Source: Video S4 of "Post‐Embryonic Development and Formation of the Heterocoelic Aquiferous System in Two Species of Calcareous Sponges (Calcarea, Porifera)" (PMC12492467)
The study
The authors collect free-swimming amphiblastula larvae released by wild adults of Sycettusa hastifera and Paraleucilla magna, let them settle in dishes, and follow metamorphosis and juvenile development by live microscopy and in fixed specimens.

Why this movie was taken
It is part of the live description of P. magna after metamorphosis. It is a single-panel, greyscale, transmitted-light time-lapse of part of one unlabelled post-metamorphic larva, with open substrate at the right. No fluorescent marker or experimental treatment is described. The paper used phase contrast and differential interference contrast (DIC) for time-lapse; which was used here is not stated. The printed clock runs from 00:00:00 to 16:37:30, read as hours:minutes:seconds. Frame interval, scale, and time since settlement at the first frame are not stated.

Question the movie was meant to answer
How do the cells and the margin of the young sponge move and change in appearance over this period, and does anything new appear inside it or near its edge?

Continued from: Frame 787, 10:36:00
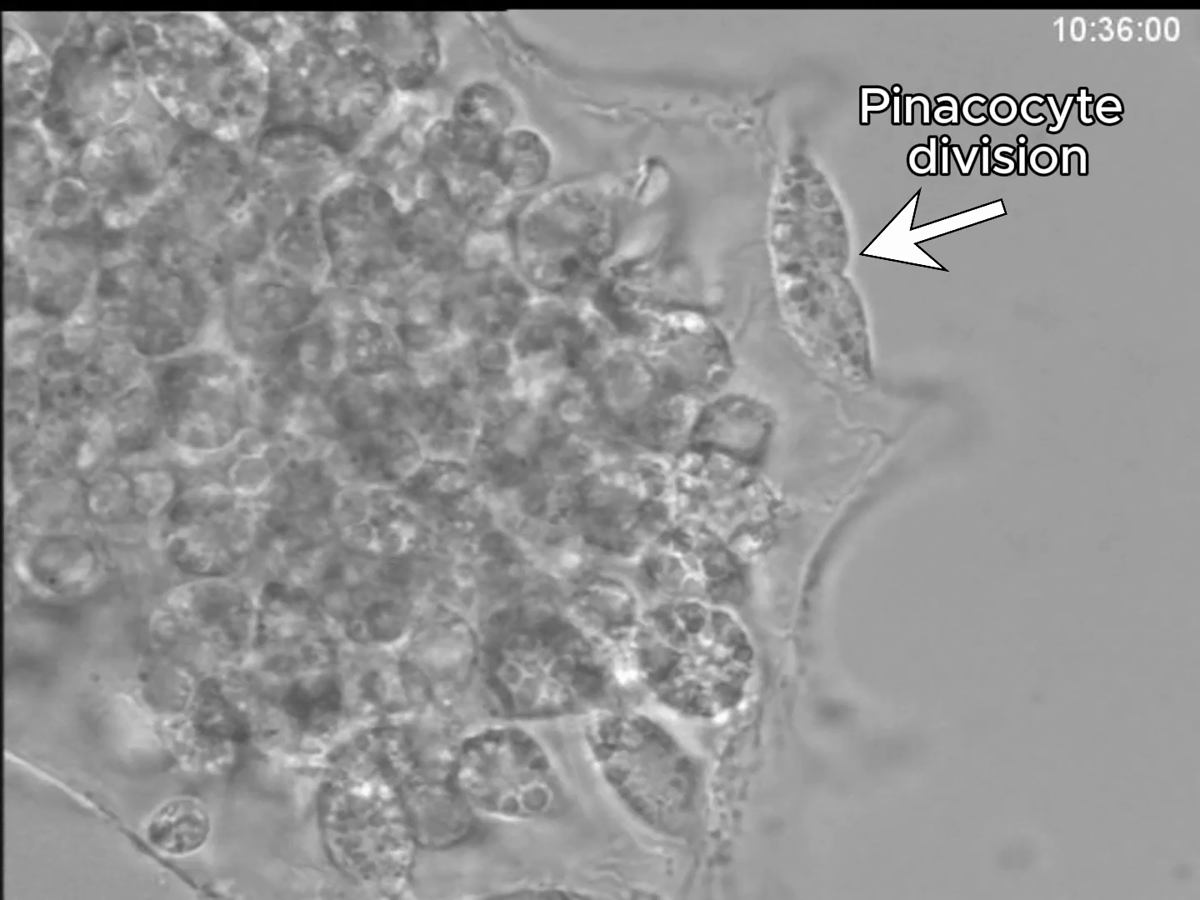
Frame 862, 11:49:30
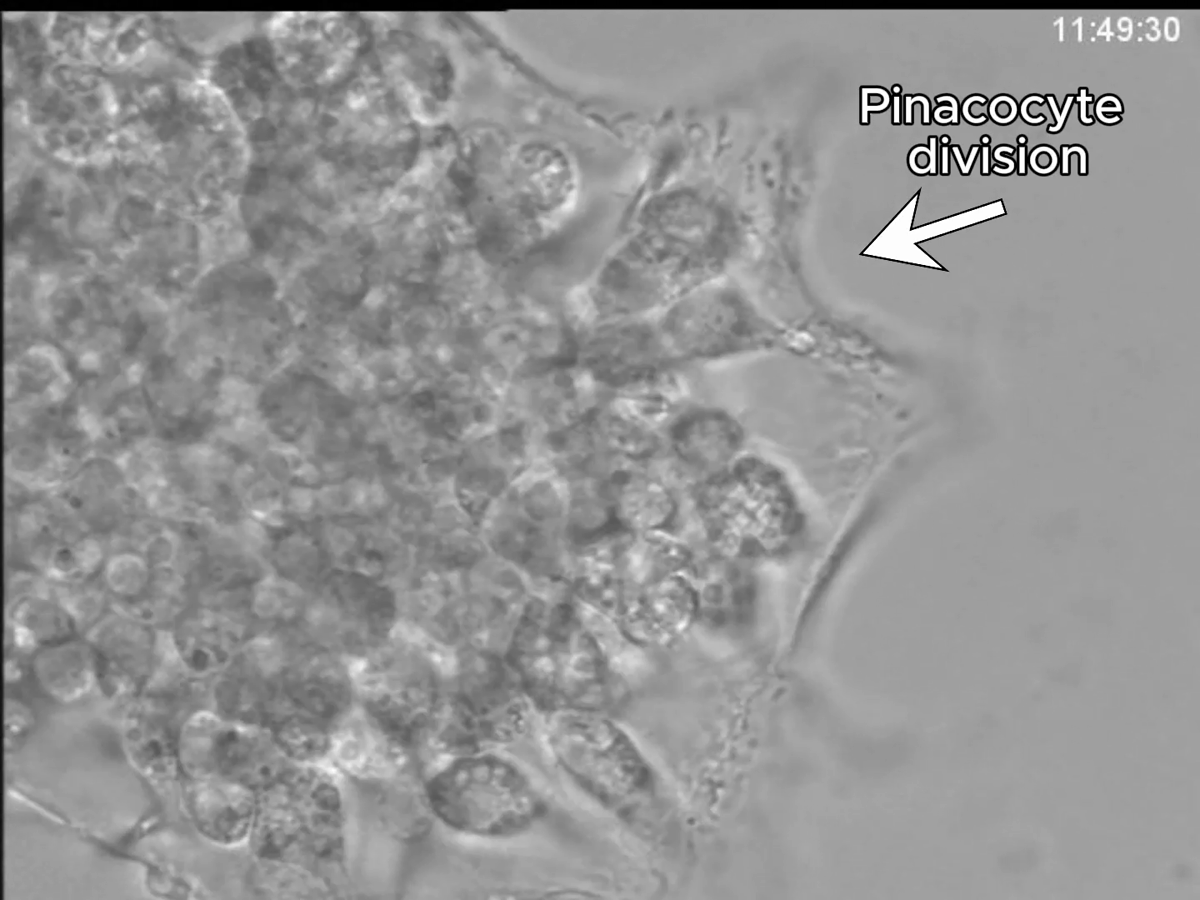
The swollen marginal pinacocyte separates into two, clear support for a second division. Its notch deepens into a narrow waist by 10:48, and by 11:01 two granular bodies stand apart on a thin strand, the upper one larger. This makes division likelier than the inner cell flattening alongside that I considered, although chromosomes remain unseen. Each body keeps its end of the margin, so adhesions there probably help pull the daughters apart.

Both then flatten: by 11:49 the upper is reduced to scattered inclusions in a thin sheet and the lower to a tapered strip at the central corner. Respreading would restore the covering with an added cell. The edge between them bows inward, as expected of a sheet under tension.

The two spicules emerge from their rounded sclerocytes as needles. Behind the upper bay the round cell still encloses its rod at 10:59, but from about 11:07 a dark needle projects beyond it toward the upper margin. At the lower site the cell narrows around its rod between about 11:11 and 11:23 and leaves a slim needle whose outer end meets the margin, roughly three times as long as at 09:06. The cells are probably stretched into thin sleeves as the mineral elongates, since calcareous spicules grow between sclerocytes. From 11:25 large inner cells also reach outward behind the daughters.

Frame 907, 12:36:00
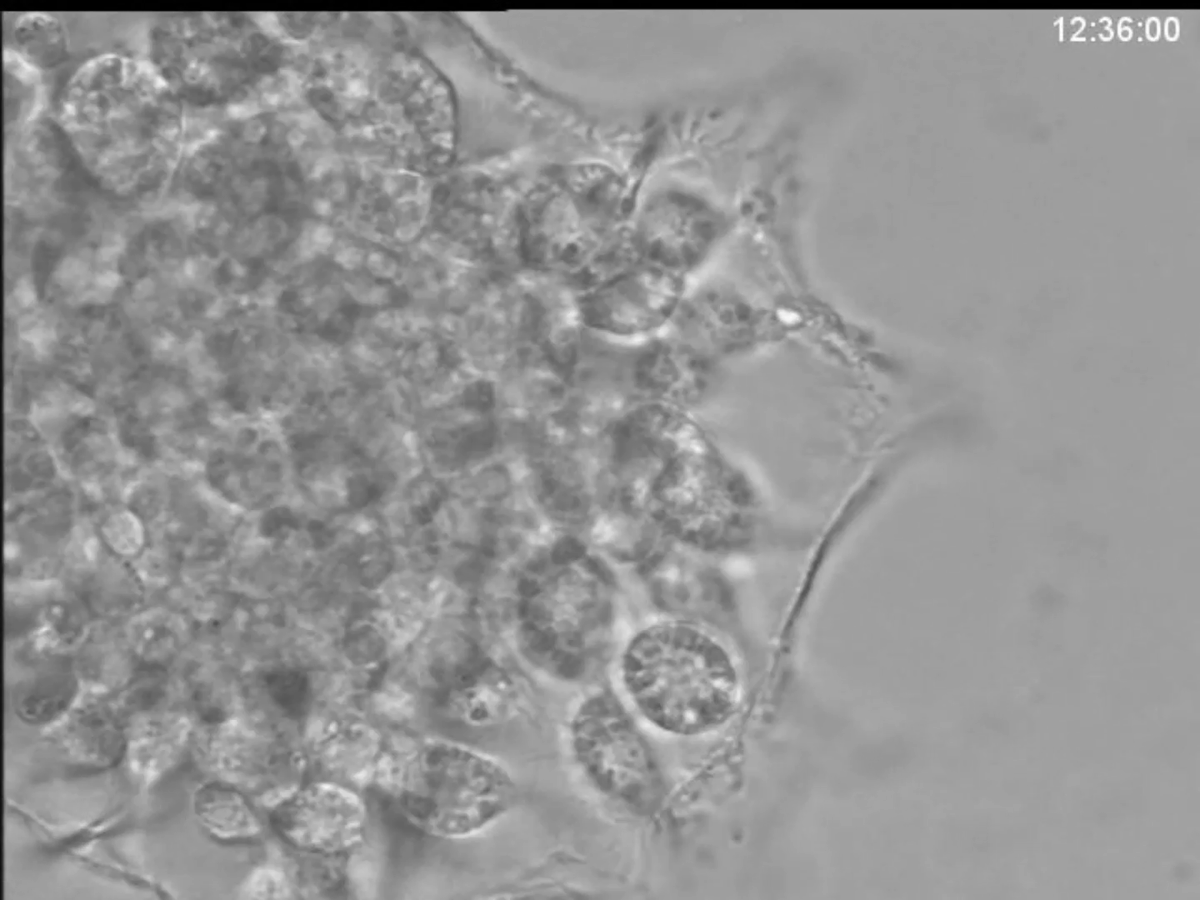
The granular inner cells use the lamella as crawling ground, while the new daughter pinacocytes appear to stay in the covering. The daughters' part of the margin remains a thin sheet and tapered strip to 12:36, supporting division as a way of adding covering cells.

Behind the lower bay, a granular cell sends a fine process to the margin at 11:57, probably a filopodium or retraction fibre. By 12:13 large vesicle-filled cells press toward the central corner. Two that are separate at 12:17 lie together at 12:21 as an elongated pair, standing off from the rim across a clear cleft that closes by 12:27, so the cleft was no lasting cavity.

A neighbour tapers toward the lower corner at 12:27. By 12:36 a strikingly round cell lies near there, its inclusions arranged around a paler centre. Cortical contraction with loosened adhesion could explain this; mitotic rounding is possible, but no chromosomes or furrow are visible.

The two needles keep their places at the edge of the body. The lower one crosses the marginal line and lengthens slightly; the upper one reaches the margin at its outer end while granular cells gather round its base. Straight, persistent and attached, they are spicules rather than folds.

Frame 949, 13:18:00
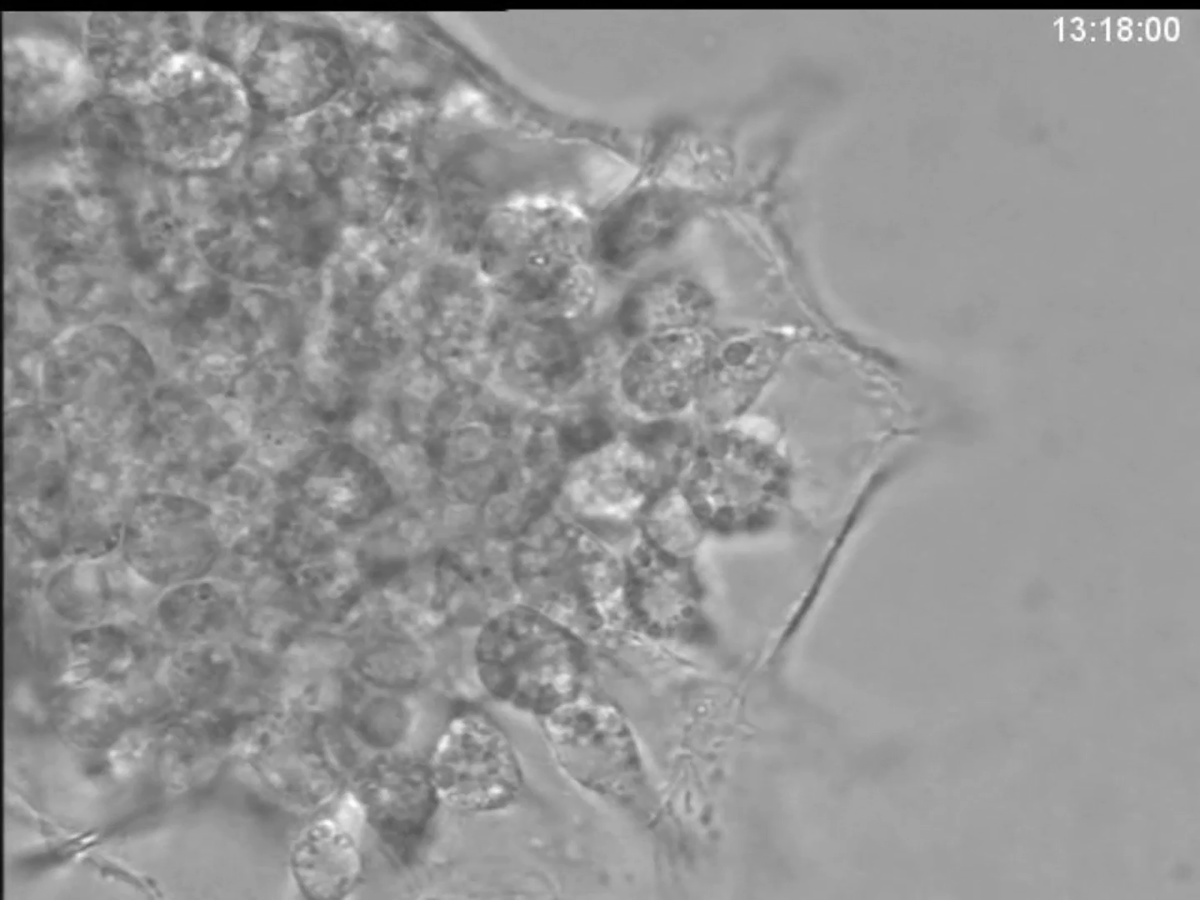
Granular cells keep using the lamella as temporary footing, and the striking roundness of the cell near the lower corner proves short-lived. It is still round at 12:42, but by 12:49 its outline is irregular and vesicles bulge from it, with no furrow seen, so transient cortical contraction now looks likelier than mitotic rounding. Two granular bodies lie there by 12:57, but neighbours are arriving, so I cannot call them daughters. By 13:18 the rim has withdrawn from the lower bay, leaving fine strands over the lamella.

Near the central corner, a spindle-shaped cell bridges the rim and margin at 12:42. By 12:57 its inclusions seem to spread along the margin, and by 13:09 only a small bright remnant is left. It may have flattened into the pinacoderm or slipped back. A pointed cell tethered there at 13:18 shows that this route is reused.

The lower needle lengthens further: from about 12:44 a blurred dark streak extends past the marginal line, and by about 13:04 the whole needle is roughly five times its visible length at 09:06. Its outer part is out of focus, so it probably slants out through or over the covering. The upper needle still ends at the margin, partly hidden by cells. A smooth clear area behind the upper margin at the end is probably bared lamella; it is too new to call a cavity.

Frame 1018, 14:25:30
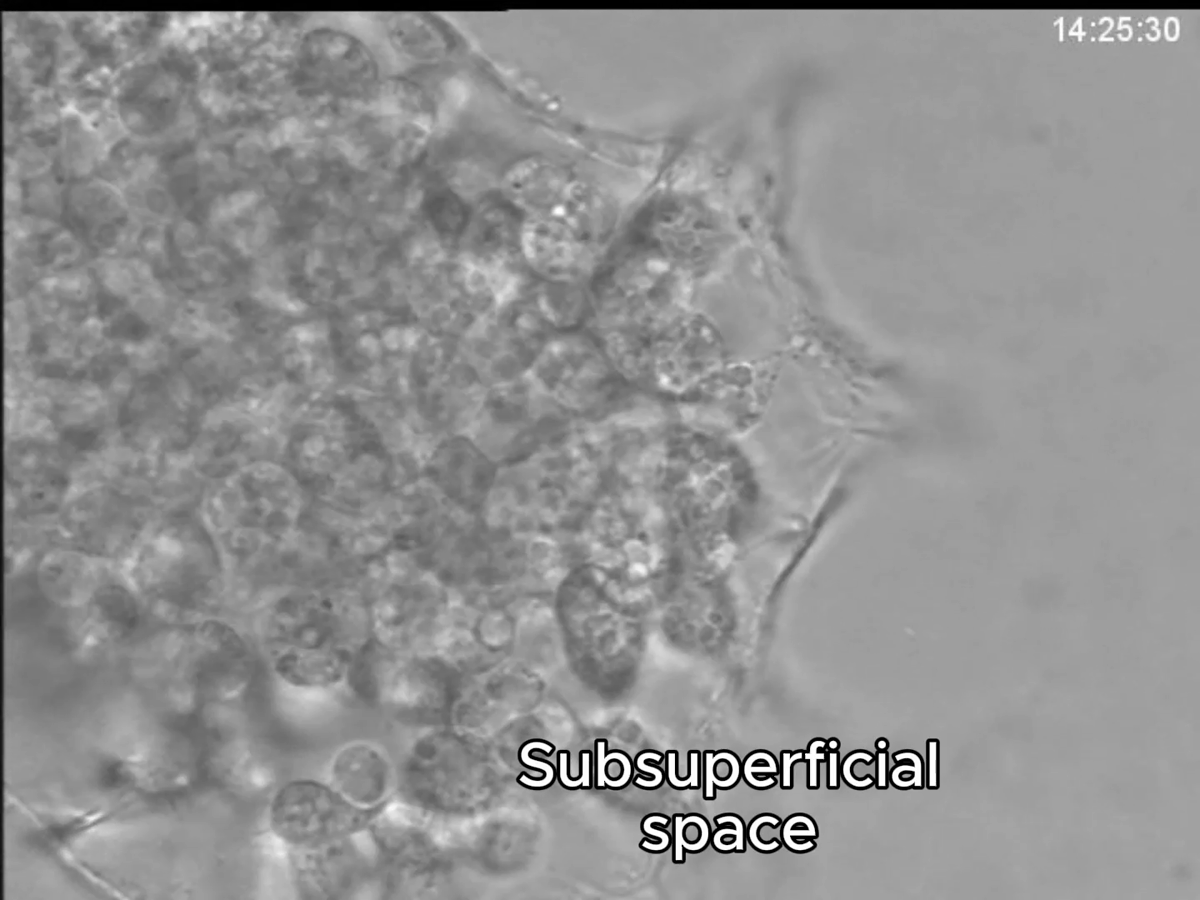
The authors now label a subsuperficial space, so the clear zone between the inner mass and the margin is best read as a compartment forming beneath the pinacoderm. This corrects my picture of cells crawling on a bare lamella: they may be moving in a shallow, probably fluid-filled gap roofed by covering cells, although no roof can be resolved here.

The gap is still unstable. At 13:30 it is wide behind the central corner, but from 13:42 granular cells taper toward that corner, and by 14:15 they fill much of the lower bay. Meanwhile the lower bay's edge bows further inward, so margin contraction also narrows it. One granular cell instead stays beside the lower corner until at least 14:15, largely set apart from the mass, probably anchored there; the label then hides it.

Deeper, some smooth cells meet along straight, polygonal contacts around 14:03–14:15, suggesting locally closer packing, but no chamber is evident. The lower needle still crosses the margin and the upper one still ends at it, without clear further lengthening. A small, bright refractile body in cells behind the upper margin by about 14:18–14:25 could be another young crystal.

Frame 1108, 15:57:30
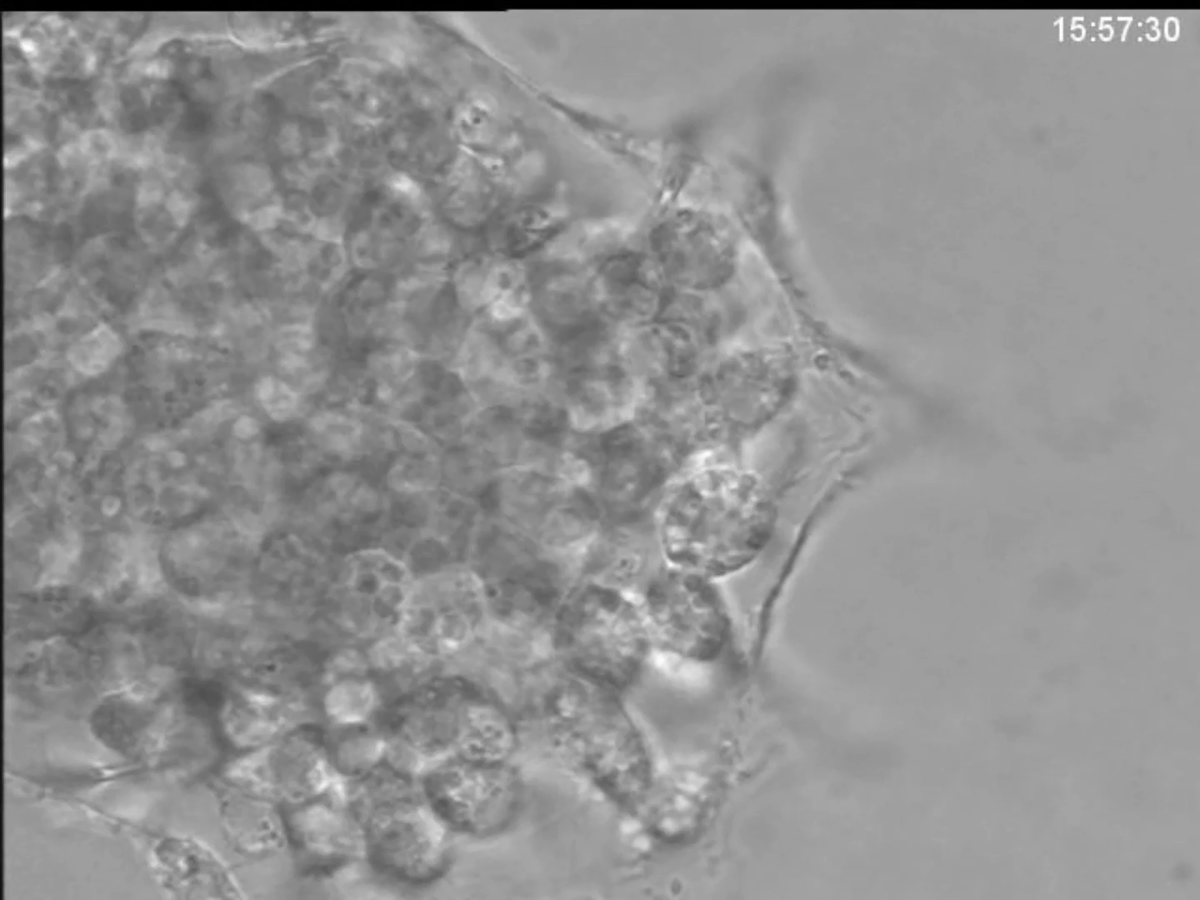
The space beneath the pinacoderm keeps being occupied and reopened, so it is a compartment that granular cells cross rather than a settled cavity. These cells crowd the lower bay by 14:57, reaching the lower corner. They then draw back, and by 15:25–15:42 a clear pocket opens between the upper and central corners; by 15:57 rounded cells have partly refilled it. The central corner stays attached throughout, so shifting cell positions, not margin advance, account for most of the change.

Two granular cells behind the lower bay stay side by side from about 15:25 to 15:57, suggesting contacts can outlast the usual shuffling. Below them, an elongated granular cell ends bridging the space to the margin, probably held by local adhesion. At the body's lower edge, a granular spindle now lies along the margin and may be a pinacocyte or a cell joining it.

The skeleton gains more elements. A long, tapered dark rod comes into view in the upper body at about 14:39–14:59 and blurs again. Behind the upper margin, the bright crystal among several rounded cells shows a three-pointed outline at 15:05–15:17, probably the start of a triradiate spicule; in calcareous sponges six sclerocytes make one (PMC5390275). The lower needle lies inside the marginal line by about 15:55. I see no definite chamber.

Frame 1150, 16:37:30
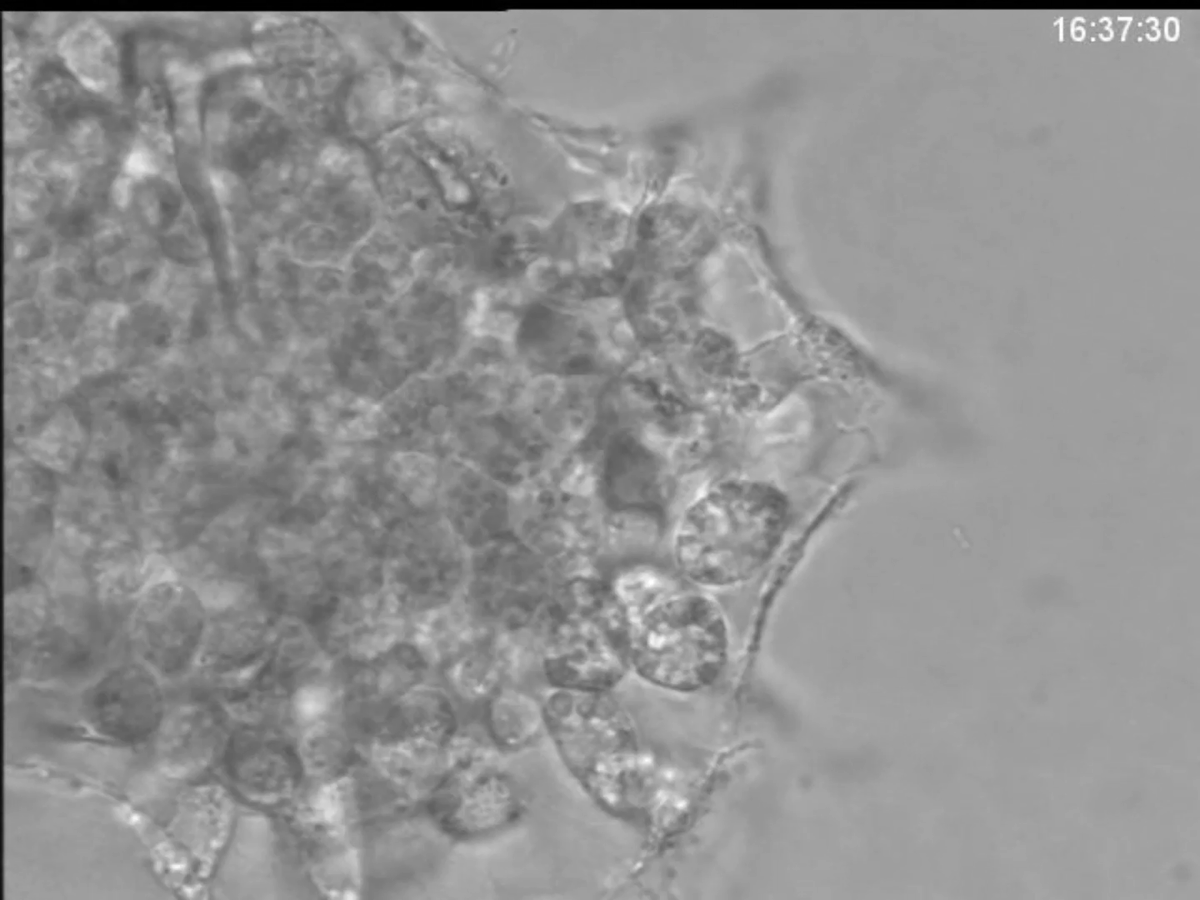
The young sponge now holds several spicules at different stages. The long, tapered rod in the upper body returns to view, distinct by 16:18 and sharp by 16:37, with other bars meeting its upper end; a triradiate spicule or several crossing ones would explain this. Its long arm is about the same length as at 14:49, so it moved into focus or was turned by shifting cells rather than growing now. Nearby, a bright wedge-shaped crystal lies within a cluster of rounded cells by 16:24–16:37, probably sclerocytes at work, and a small round cell beside it encloses a short bar. The two needles at the lower edge and upper corner are still present, though less of each is in focus.

The subsuperficial space stays clear between the upper and central corners from about 16:18, crossed by thin processes at the end. Behind the lower bay, large granular cells round up but remain neighbours, while below them one loses its link to the margin, then granular bodies taper outward and bridge the space again by 16:37. Other cells span it at the body's lower edge. Transient adhesion and contraction explain this better than a settled lining. The central corner holds, and no definite choanocyte chamber or osculum has appeared by the end.

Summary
The young sponge, filmed from about two hours after settlement, is a motile inner cell mass behind a thin pinacoderm anchored at a few lasting corners. At 00:00 the covering is a broad granular lamella continuous with the mass; by 04:45 rounded cells form a scalloped rim behind it, and by 16:37 a clear space separates much of the rim from a narrow edge. Granular cells, probably carrying larval reserves, repeatedly cross this zone, adhere, contract and return, which fits weak cell-cell attachment. Two marginal cells appear to divide. One pinches in two at 05:32–05:36 with unequal shares of vesicles, and its daughters leave the edge by about 06:21. Another thickens from 09:25, is waisted by 10:48, forms two bodies by 11:01 and respreads by 11:49, probably adding to the covering. Spicules begin as tiny rods in small rounded cells: one at the lower edge from about 08:55, another behind the upper bay from about 10:08. Both project as needles by 11:25, and the lower one crosses the margin. A larger rod (14:39–14:59, 16:18–16:37) and a three-pointed crystal (15:05–15:17) follow. The authors label a subsuperficial space by 14:25, though cells still enter and leave it. I saw no definite choanocyte chamber or osculum.

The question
Largely yes. Inner cells continually change shape and neighbours and make reversible excursions, while the central corner holds and the edge bows inward (04:45, 07:42, 16:37). The covering changes from a broad granular sheet to a thin edge outside a clear gap (00:00 versus 16:37). New things appear: divided marginal cells (05:32–05:42, 10:36–11:49), spicules (09:06–13:04 at the marked site, with more later) and the subsuperficial space (labelled by 14:25, clear at 16:37). The marked spicule grows roughly fivefold in visible length from 09:06 to 13:04, although tilt and focus limit that figure. Chromosomes are not visible, so the divisions rest on pinching. Without labels or depth, cell types and the space's roof remain inferred.

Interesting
First, both marginal cells divide while stretched along the edge (05:30–05:36, 10:15–11:01), so the covering may divide without giving up its hold, but only the second pair visibly stays. Unequal reserves or lost adhesion might explain the first pair's retreat. I am fairly confident of the divisions, less so of the fates. Live DNA and membrane dyes, with adhesion imaging and lineage tracing, would test this.

Second, the first two spicules start in cells next to the covering and extend toward or across the margin near its corners, while cells are still shuffling. Perhaps sclerocytes settle where the sheet is anchored, or the needles help prop it. My confidence is high that they grow, low for any mechanical role. Calcein pulse labelling of the mineral, sclerocyte markers and blocking of calcification would separate these.

Third, the edge grows more concave between fixed corners while the clear space opens. Marginal tension combined with retreat of the mass could shape this compartment; fluid entry could also contribute. My confidence is moderate for tension, low for its role. Laser cuts at the edge, myosin inhibition and confocal imaging with a fluid tracer would separate these.

